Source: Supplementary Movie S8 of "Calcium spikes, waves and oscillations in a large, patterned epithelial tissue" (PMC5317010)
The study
The authors film calcium in wing imaginal discs dissected from third-instar Drosophila larvae and kept in culture, and use drugs and genetics to ask which parts of the calcium machinery matter there.

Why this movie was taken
It is one of the drug tests. A disc ubiquitously expressing the calcium sensor GCaMP5G (grey; brighter when cytoplasmic calcium rises) is cultured in Schneider's medium with 5% fly extract and filmed before and then during treatment with 2-APB (10 µM in the methods), an inhibitor of IP3 receptors and store-operated calcium entry. Single panel; a printed label gives the treatment phase. LED-excited fluorescence with a CCD camera and 20x air objective, at 23 °C. The printed clock (mm:ss) runs from 00:00 to 99:40. The methods give one frame every 5 to 10 s, with pauses for medium changes; the exact interval in this file is not stated. No scale bar is visible in the two frames seen.

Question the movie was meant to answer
Does calcium activity in the cultured disc differ before and during 2-APB treatment, and if so, how?

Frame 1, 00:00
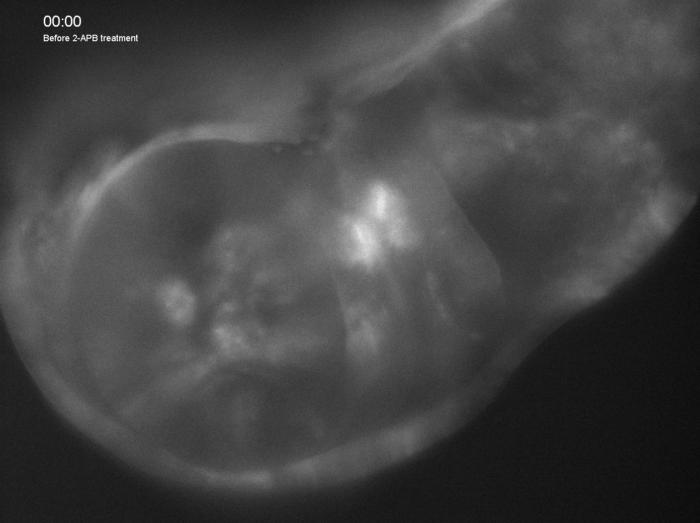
The wing imaginal disc is a folded epithelial sac that will form the fly's wing and part of its thorax. Here the broad rounded end is probably the pouch, the future wing blade, bounded by the curved folds of the hinge, with the notum tapering away beyond them. Its columnar cells are joined by gap junctions and overlain by a thin peripodial layer. In other work on this tissue, agonists in fly extract are thought to activate phospholipase C (PMC8601605), and slow calcium waves need the IP3 receptor on the endoplasmic reticulum, the SERCA pump and the gap-junction protein Inx2 (PMC4980486). 2-APB is used here to block release through IP3 receptors and store-operated refilling, although in several vertebrate lines 10 µM strengthens that refilling rather than blocking it (PMC7460636). This untreated phase is the baseline.

At this moment calcium is unevenly distributed. GCaMP5G is brightest in a few adjoining patches near the hinge folds, with weaker patches within the pouch, while most of the epithelium sits at a dim, even level. The patches look many cells wide, which fits local groups of coupled cells with raised calcium rather than a disc-wide wave. One frame cannot show whether they are transient or sustained, and the bright rim and folds probably reflect tissue seen edge-on, where more sensor overlaps, rather than higher calcium.

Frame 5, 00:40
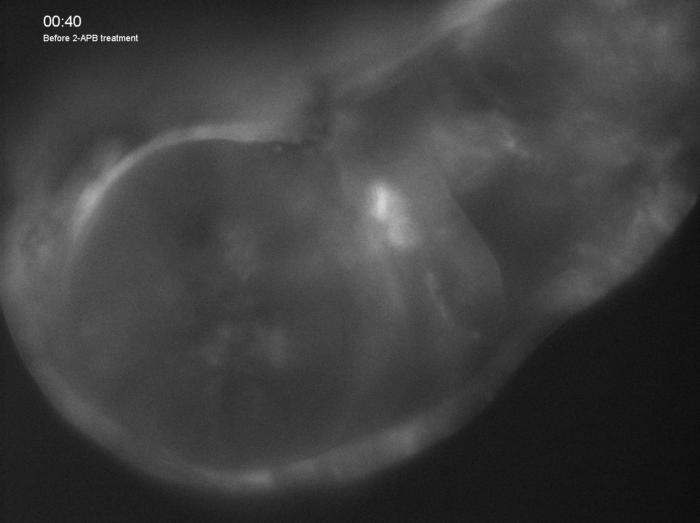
The pouch cells are clearing calcium, so most of the patches at the start were transients lasting tens of seconds. The brightest pouch patch breaks up and fades within about 30 s, while weaker patches appear beside it and farther across the pouch, then dim too. By 00:40 only faint islands remain. This staggered timing suggests that small groups of cells fire and recover somewhat independently. Some activity may pass to neighbours through gap junctions, but no continuous front crosses the pouch.

Recovery probably reflects IP3 receptors closing while SERCA and plasma-membrane pumps remove calcium. It cannot be due to 2-APB, which has not been added. Bleaching alone is unlikely, because the brightest pouch patch loses about a third of its signal while the rim loses less than a tenth.

In the hinge, two patches fade, but the one nearest the notum persists throughout. Those cells may have sustained release or entry, or slow clearance. Part of the glow is probably ordinary tissue structure, because the hinge band is also bright at rest in other discs of this study, including one cultured without fly extract. The baseline therefore fluctuates, and a brief quiet spell under the drug would not by itself show inhibition.

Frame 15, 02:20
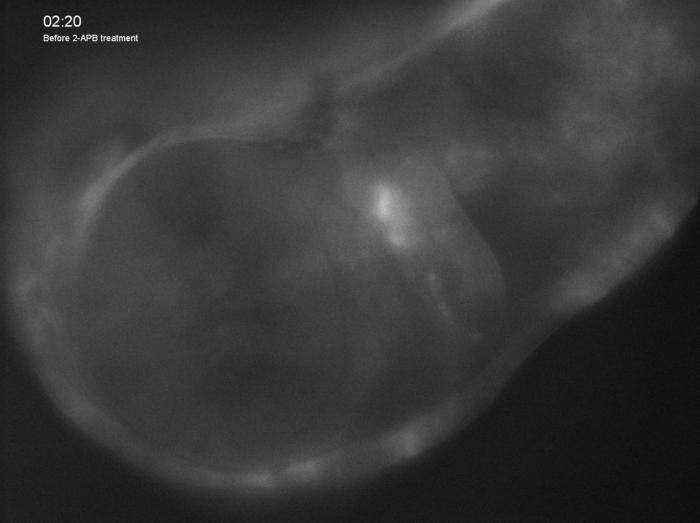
The pouch has entered a quiet phase between calcium transients. Its last small active groups shrink and fade in place by about 01:10 to 01:30, and no clear new patch or wave follows through 02:20. These cells cleared their calcium without recruiting neighbours, so gap-junction coupling alone did not sustain spread. The pause could be a refractory period, with IP3 receptors recovering and stores refilling, or IP3 may simply be below threshold. GCaMP cannot separate these, and the drug is still absent.

The whole disc is settling. Quiet pouch cells lose about a fifth of their signal by 01:20 and then hold level, which fits recovery from a calcium rise present when filming began better than steady bleaching. The hinge group remains the brightest site but also dims by nearly a fifth, so its calcium is probably falling slowly rather than holding. A small bright spot in the notum beyond the hinge fades. Short segments of the lower pouch margin brighten modestly, possibly local calcium rises, while the opposite rim dims.

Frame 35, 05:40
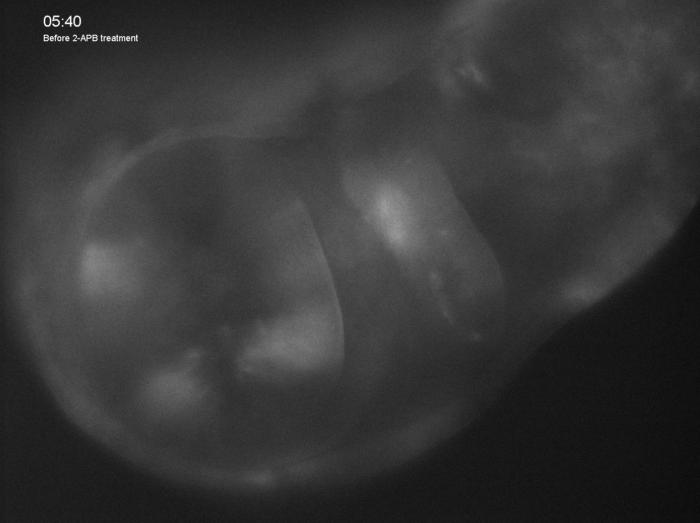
The pouch has left its quiet phase and is firing again, with drug still absent, so the earlier pause of about a minute and a half was part of its normal cycling. A small cell group beside the dark upper wedge starts at about 02:50, stretches to the hinge-side fold by 03:10 and forms a broad patch by 03:30. It then retracts to its inner end, is largely cleared by 04:00, and flashes there again at 04:20. Cells along the fold and a separate group below them fire from about 04:40. The lower group enlarges from 05:10, mainly toward the fold, while two distant groups light up across the pouch. This local spread suggests regenerative IP3-receptor release, helped by gap junctions passing IP3 or calcium. The distant groups probably started independently, since no front is seen linking them.

The signal ends sharply at the fold, as pouch waves also do at the dorsal hinge folds of a young disc in this study. Coupling may be weaker there, or the neighbouring tissue may simply lie at another depth.

The hinge group remains raised but dimmer, and a small notum group has brightened. The bright lower-margin segments mostly faded, consistent with brief local transients.

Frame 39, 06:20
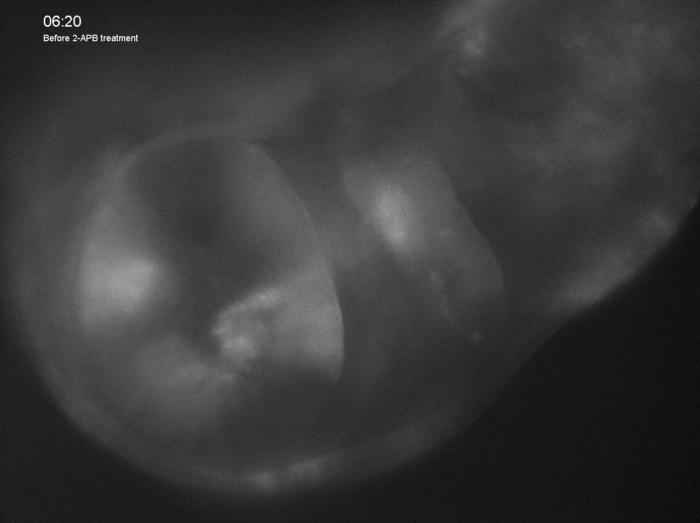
The pouch cells are now recruiting their neighbours, so these transients have become slow, spreading calcium waves while the drug is still absent. The group against the fold advances over about 40 s along the fold and inward, with a bright, ragged edge by 06:10 to 06:20 and slightly dimmer cells just behind part of it. Its opposite border barely moves. On the far side of the pouch, another group enlarges and its peak shifts inward. The lower group broadens toward the fold-side group but dims, leaving a narrow gap at most.

A sharp edge that stays bright suggests regenerative release, with each cell's IP3 receptors triggered by IP3 or calcium from its neighbours, rather than passive dilution from one source. The unequal directions may reflect refractory cells, uneven IP3 or local coupling. Weaker signal also extends up both flanks of the upper pouch to its rim, so activity now frames the dark upper wedge, which itself barely rises.

The hinge group changes little, while short lower-margin segments brighten again. Baseline activity thus includes both local transients and spreading waves, two behaviours to compare under 2-APB.

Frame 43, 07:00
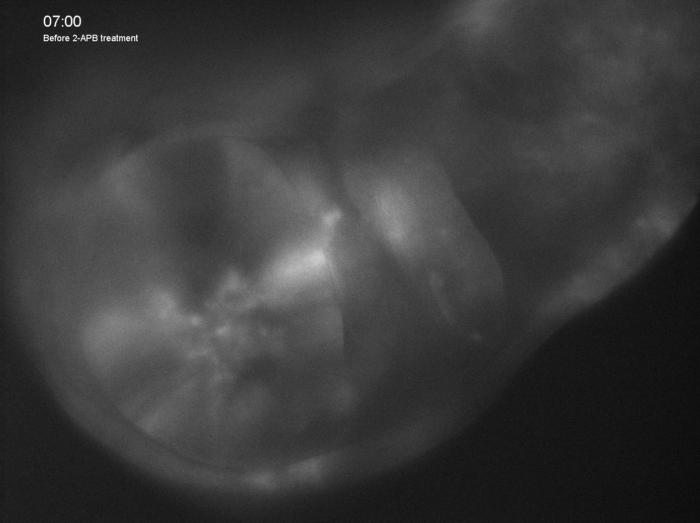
The separate active groups in the pouch have joined into an irregular belt of raised calcium, still without drug. By 06:50 the far-side group has extended inward and toward the lower pouch, meeting the central cells, while the lower group has spread to the pouch margin. The gap between the lower and fold-side groups has closed.

Activity is also moving on rather than simply accumulating. Cells that were bright at 06:20 in the far-side group and the lower fold-side group dim as neighbours rise, and by 07:00 the strongest signal is a band farther up the fold. This front-and-recovery pattern supports regenerative IP3-receptor release relayed through gap junctions, with pumping and receptor inactivation probably restoring calcium behind it.

The upper central pouch stays dim although active cells border it, perhaps because it is refractory or has too little IP3. A small bright spot and diffuse signal appear at the fold, so that boundary may not be a complete block, although overlapping tissue makes this uncertain. The hinge group persists, somewhat dimmer.

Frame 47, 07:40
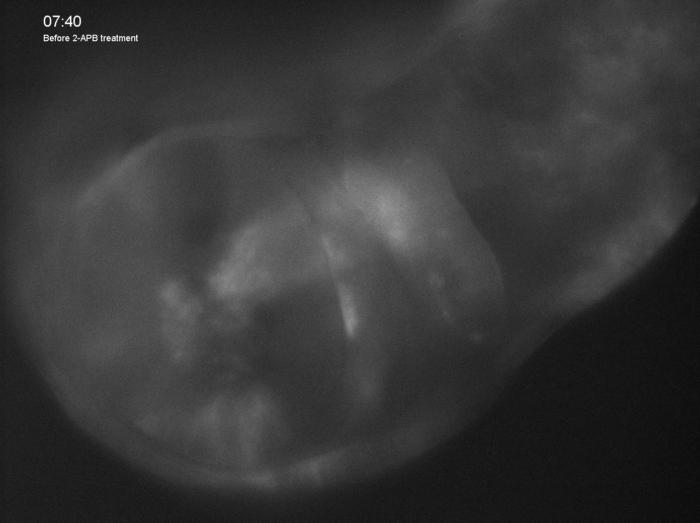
The calcium belt is now breaking up into moving fronts, still without drug. Cells in the far-side group and along the lower fold dim, while the fold-side wave advances into upper-central pouch that was quiet at 07:00. Its trailing border clears as its front advances, leaving by 07:40 a broader, dimmer sector with a fairly sharp inner edge. Recovery behind an advancing front favours relayed IP3-receptor release over spreading from one source. The fading peak may mean less release per cell, perhaps from less IP3 or partly depleted stores. The darkest wedge of upper pouch still does not join.

Cells at the fold also fire: signal appears on its hinge side by 07:20 to 07:30, then a narrow bright strip extends along it toward the lower margin. The fold is therefore probably not a complete block, though a separately triggered or overlying cell layer could look similar. The hinge group brightens toward its pouch-facing end, possibly recruited by this wave. A separate patch near the lower pouch margin persists.

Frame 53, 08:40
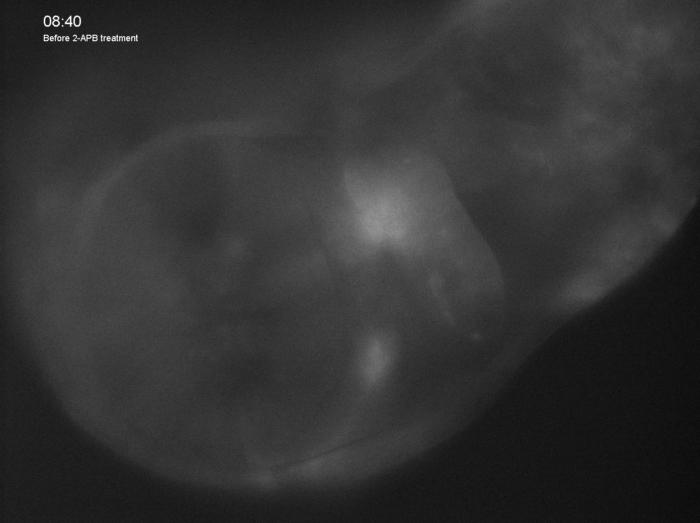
The pouch wave is dying out while a separate wave continues in the hinge fold, still without drug. The fold-side wave clears from behind, leaving a ragged central island at 07:50 to 08:00 that shrinks almost to nothing by 08:40. The far-side group fades by about 08:10 and the lower group by about 08:30. The island borders the dark upper wedge, which never joins, so the front probably failed to trigger release there. Low IP3 or weak coupling are possible reasons, and the cells behind may be refractory.

In the fold, the strip's peak moves toward the lower margin, brightens again at 08:20 and ends as one compact patch, with a faint band curving on to the margin from about 08:10. Renewed brightness during travel favours regenerative relay along the fold. The adjacent pouch stays quiet, perhaps because it fired recently or couples weakly across the fold.

The hinge group becomes more compact toward the pouch and stays bright, so it follows a different time course from the pouch.

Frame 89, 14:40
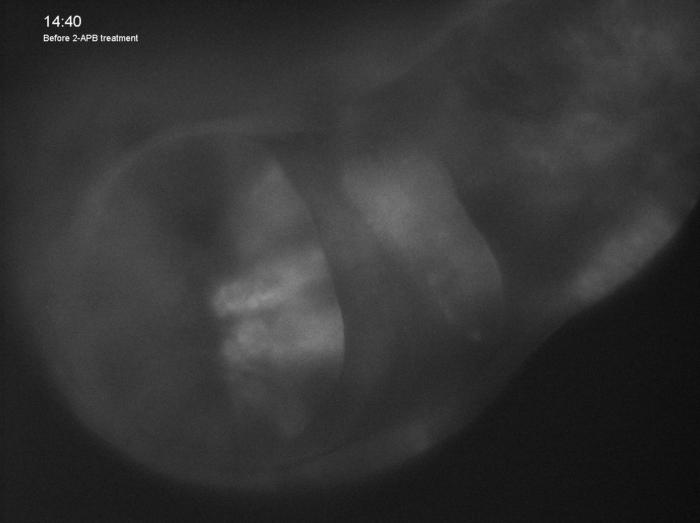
The pouch has recovered from its second quiet phase and launched a new wave, still without drug. The fold signal spreads on to the lower margin by 09:00 and clears by about 10:00. Pouch cells then rest from about 08:50 to 13:00, apart from one or two tiny, brief spots, longer than the first pause. IP3-receptor recovery, store refilling or slow IP3 build-up could set the delay.

A small group beside the dark upper wedge fires at 13:10 and becomes a band reaching the fold by 13:30. This is close to where the 02:50 activity began, so that site may be unusually excitable. One limb of the front then climbs the fold to the upper rim by 14:00, while a weaker one moves downward. A separate group lower down enlarges toward it, and far-side cells fire briefly from about 13:50 to 14:30. By 14:40 the approaching groups form two bright bands side by side. Spread in several directions from several starts argues against one fixed pacemaker. The inner edge again excludes the dark upper wedge, suggesting a local barrier, low excitability or weak sensor signal.

Notum-margin cells fire by 09:00, fade by 11:00, fire anew at about 13:10 and spread their signal along the margin. The hinge group dims and broadens, so its elevation is prolonged but not fixed.

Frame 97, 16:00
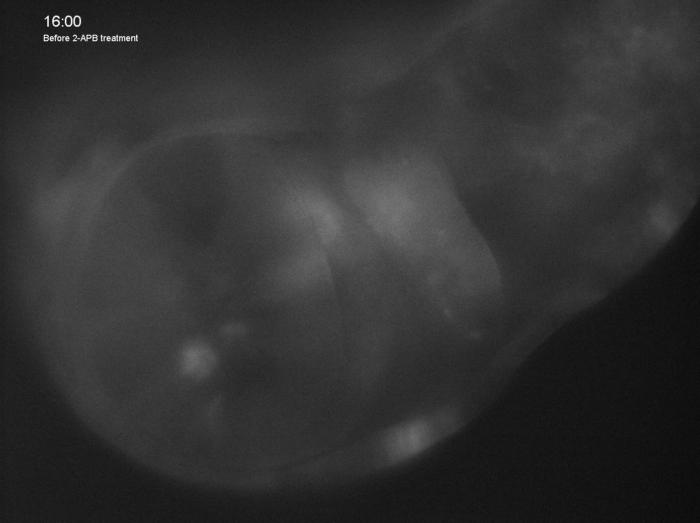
The pouch wave is ending by fragmentation and staggered recovery, still without drug. Its two bands merge by 14:50 to 15:10; from 15:20 the inner edge breaks into ragged cell clusters, while the fold-side cells clear from the lower end upward, leaving a shrinking wedge along the upper fold by 15:50. The peak therefore shifts up the fold as the wave dies. Neighbouring cells probably differ in IP3, store filling or refractory state.

A bright patch appears at the upper fold by 15:40 to 15:50, then spreads and dims over the boundary by 16:00. This resembles the earlier pouch-then-fold sequence and suggests occasional relay across it, although overlapping layers could look similar. One inner cluster becomes a compact, brighter spot by 16:00, so local release can rekindle.

Lower-margin cells fire from about 15:00 to 15:10 and stay active, while the notum-margin group clears to a small spot. Diffuse signal also rises outside the far pouch rim, perhaps in the peripodial layer, where this study describes an out-of-focus wave in another disc. The hinge group stays raised throughout.

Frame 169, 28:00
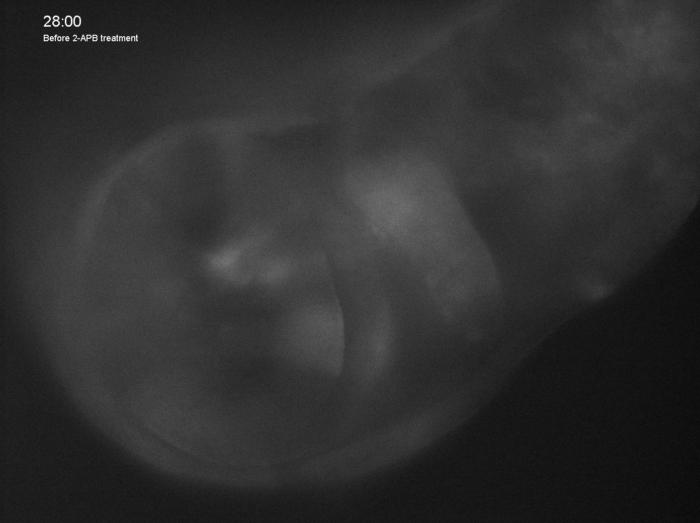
The disc remains excitable through 28 minutes without drug, and its cells keep relaying calcium between regions. Far-side pouch cells fire from 17:00 to 18:20. After brief activity in small sectors at the upper and lower pouch rim, two groups against the fold fire from about 21:00 and merge near 22:10. Their signal then moves inward as a curved central band by 23:00 to 24:00 and shrinks to a spot by 25:10. Recurrence shows that stores refill and the sensor still responds, so the baseline is not simply running down.

The hinge then sends activity the other way. Its pouch-facing cells brighten from 23:50 to 24:40, signal curls onto the fold by 25:20, covers the upper fold and adjoining pouch by 25:50 to 26:20, and runs down the fold as a strip to a patch by 27:40. This continuous path supports hinge-to-fold relay, although a wave in an overlying peripodial layer could look similar.

In the notum, strand-like signal moves toward the hinge from 18:00 to 21:00, perhaps including muscle precursors beneath the epithelium. Notum-margin and lower-margin cells also fire. At 28:00 a ragged group borders the dark upper wedge, which still shows no clear firing, and another stops at the fold while a faint strip glows beyond it. The rest of the hinge stays raised.

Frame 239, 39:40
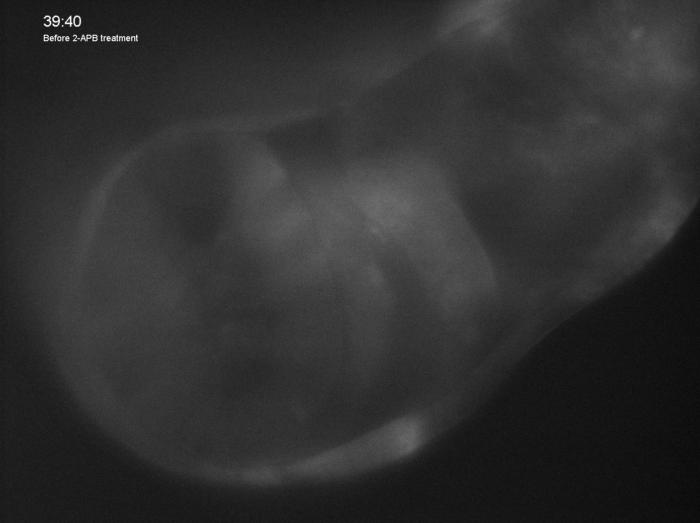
The untreated pouch completes another cycle of rest, broad calcium activity and recovery, so it can still release and clear calcium strongly after more than half an hour. It is nearly quiet only from about 30:30 to 32:10. A far-side spot then grows from 32:40 to occupy the whole far side by 34:00, while cells on the other flank of the dark upper wedge, lower pouch cells and fold-side cells join separately. The fold-side group contracts inward to a bright island by 35:10, far-side and lower signals merge, and by 35:50 to 36:10 all form one belt. It collapses toward the centre and clears by 37:10. Separate groups therefore spread until they join. The wedge stays dark even when flanked by activity, which favours low excitability or low sensor signal there.

Notum-margin cells fire and spread signal along that edge in repeated bouts, peaking near 14:00, 20:30, 28:50 and 38:10, so they recur every 6 to 10 minutes while other regions keep different times. Lower-margin spots at 37:30 become a strip whose peak moves toward the notum by 39:40. A fold spot at 37:50 is followed by a bright strip along the upper fold at 38:30 to 38:50, then by raised pouch cells beside it. The hinge band stays raised but ends dimmer.

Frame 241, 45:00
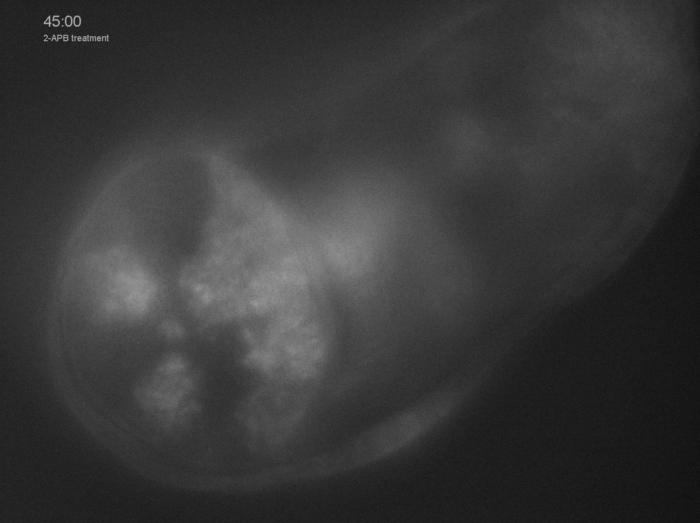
The pouch is strongly active in this first view under 2-APB, so its cells have not yet stopped raising calcium. In the last untreated seconds, to 39:50, cells on both sides of the upper fold brighten. About five minutes are then missing for the medium change. By 45:00 a large, granular group fills the pouch beside the fold, with separate groups on the far side and lower down, and the pouch-facing hinge is raised too. The dark upper wedge still does not join.

Activity now does not show that the drug fails. It may not yet have reached or blocked the cells, and its time of addition is unknown. Fresh fly extract or flow during the medium change could also have triggered release. In several vertebrate cell lines, 10 µM 2-APB or less enhances store-operated entry (PMC7460636). One view cannot tell a passing wave from sustained elevation.

The lower-margin strip remains. The disc has shifted, focus has changed and this phase is displayed with flatter contrast, so the dimmer notum and margin are not evidence of inhibition, and resting brightness cannot be compared across the change.

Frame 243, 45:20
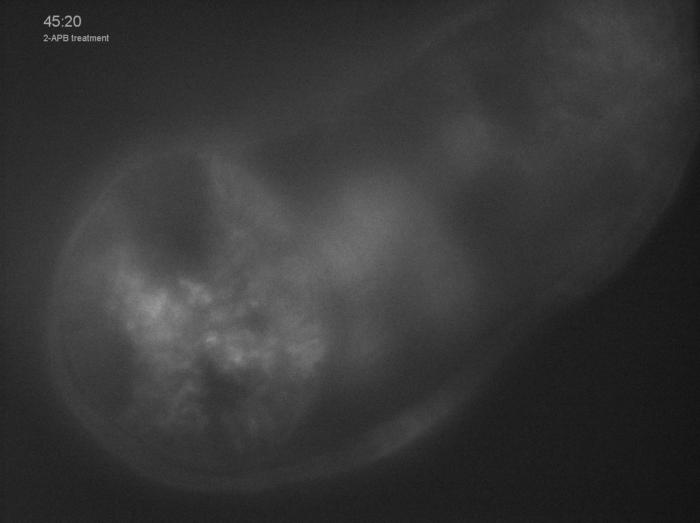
The pouch cells are still relaying calcium release and then clearing it under the 2-APB label, so the activity at 45:00 was moving waves rather than a sustained elevation. By 45:10 the far-side group has advanced inward, and central cells have fired in the gap between it and the fold-side group. By 45:20 they form one ragged belt of small bright clusters reaching the fold. Behind it, cells along the upper fold and at the outer edge of the far-side group dim, while the lower group becomes fainter and more diffuse. A slight focus change cannot explain opposite changes within one epithelium.

Release, relay and pumping therefore still work in these cells. 2-APB has probably not yet reached an effective level inside them, or 10 µM blocks only partly. Relay also argues against strong gap-junction block, a side effect of the drug in other cells.

The dark upper wedge again stays out. The hinge group's pouch-facing peak fades, although blur there makes recovery uncertain.

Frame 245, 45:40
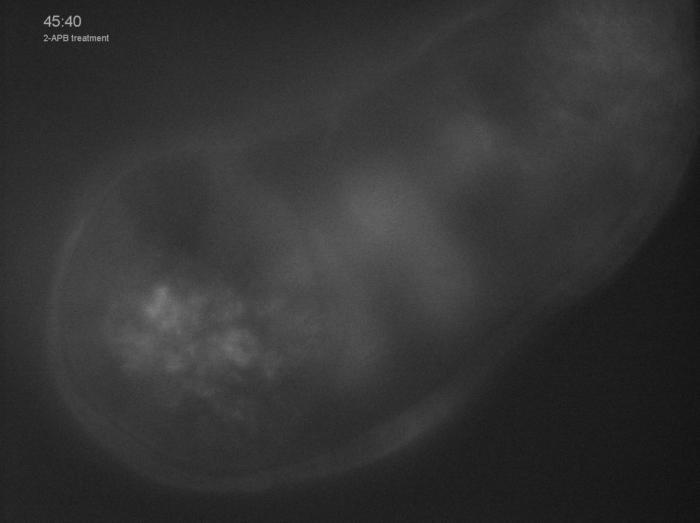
The pouch wave is now collapsing, with calcium cleared faster than new cells are recruited. From 45:20 to 45:30 the belt dims and breaks up, and by 45:40 the raised area has roughly halved. Its fold-side end has almost cleared, the lower group has faded to faint traces, and two ragged clusters remain in the central and far-side pouch. Cells along the upper fold also return close to the level of the dark wedge. Signal reaches slightly into previously dim cells beside the far-side cluster, so some local release or relay probably continues.

Clearance of many cells within about 20 s suggests that SERCA and plasma-membrane pumps are still working. 2-APB may be starting to limit IP3-receptor release, but untreated waves also ended by fragmenting, so this decline alone cannot show inhibition. The stronger test is whether the pouch fires again after a rest of comparable length.

The hinge end facing the pouch also loses about half of its raised signal, in step with the wave, so it was probably part of the same bout. The lower-margin strip persists faintly.

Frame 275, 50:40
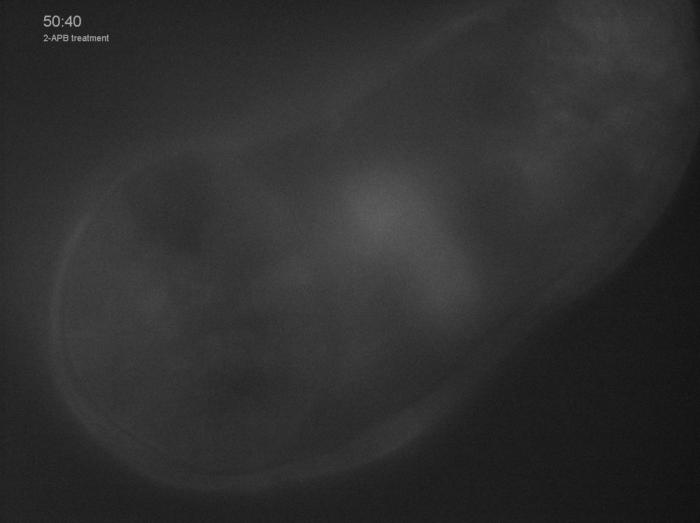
The pouch has fallen silent, and calcium release has stopped in several regions at once. The last central and far-side clusters clear by 46:30, and no new group fires there through 50:40. The pouch-facing hinge and lower-margin strip fall with the wave, to near their later level by about 46:10. The small active group between hinge and notum fades more slowly, by about half at 47:30 and almost completely by 50:40, without spreading. This fits 2-APB reaching the cells and blocking IP3-receptor release. Whether store-operated refilling is also reduced at this dose is unclear. Pumps can still clear calcium, but cells no longer start or relay waves. However, the longest untreated rest, 08:50 to 13:00, lasted as long as this silence, so inhibition is likely, not yet proven.

A broad hinge glow remains after the hinge's transient signal has gone, so this remainder probably does not depend on ongoing release in the way the waves do. Thick, sensor-rich tissue is the likeliest reason, because the hinge band also glows at rest in other discs, though a slow leak is possible. The upper wedge remains darker than even the resting pouch, which favours low sensor signal or different tissue depth there.

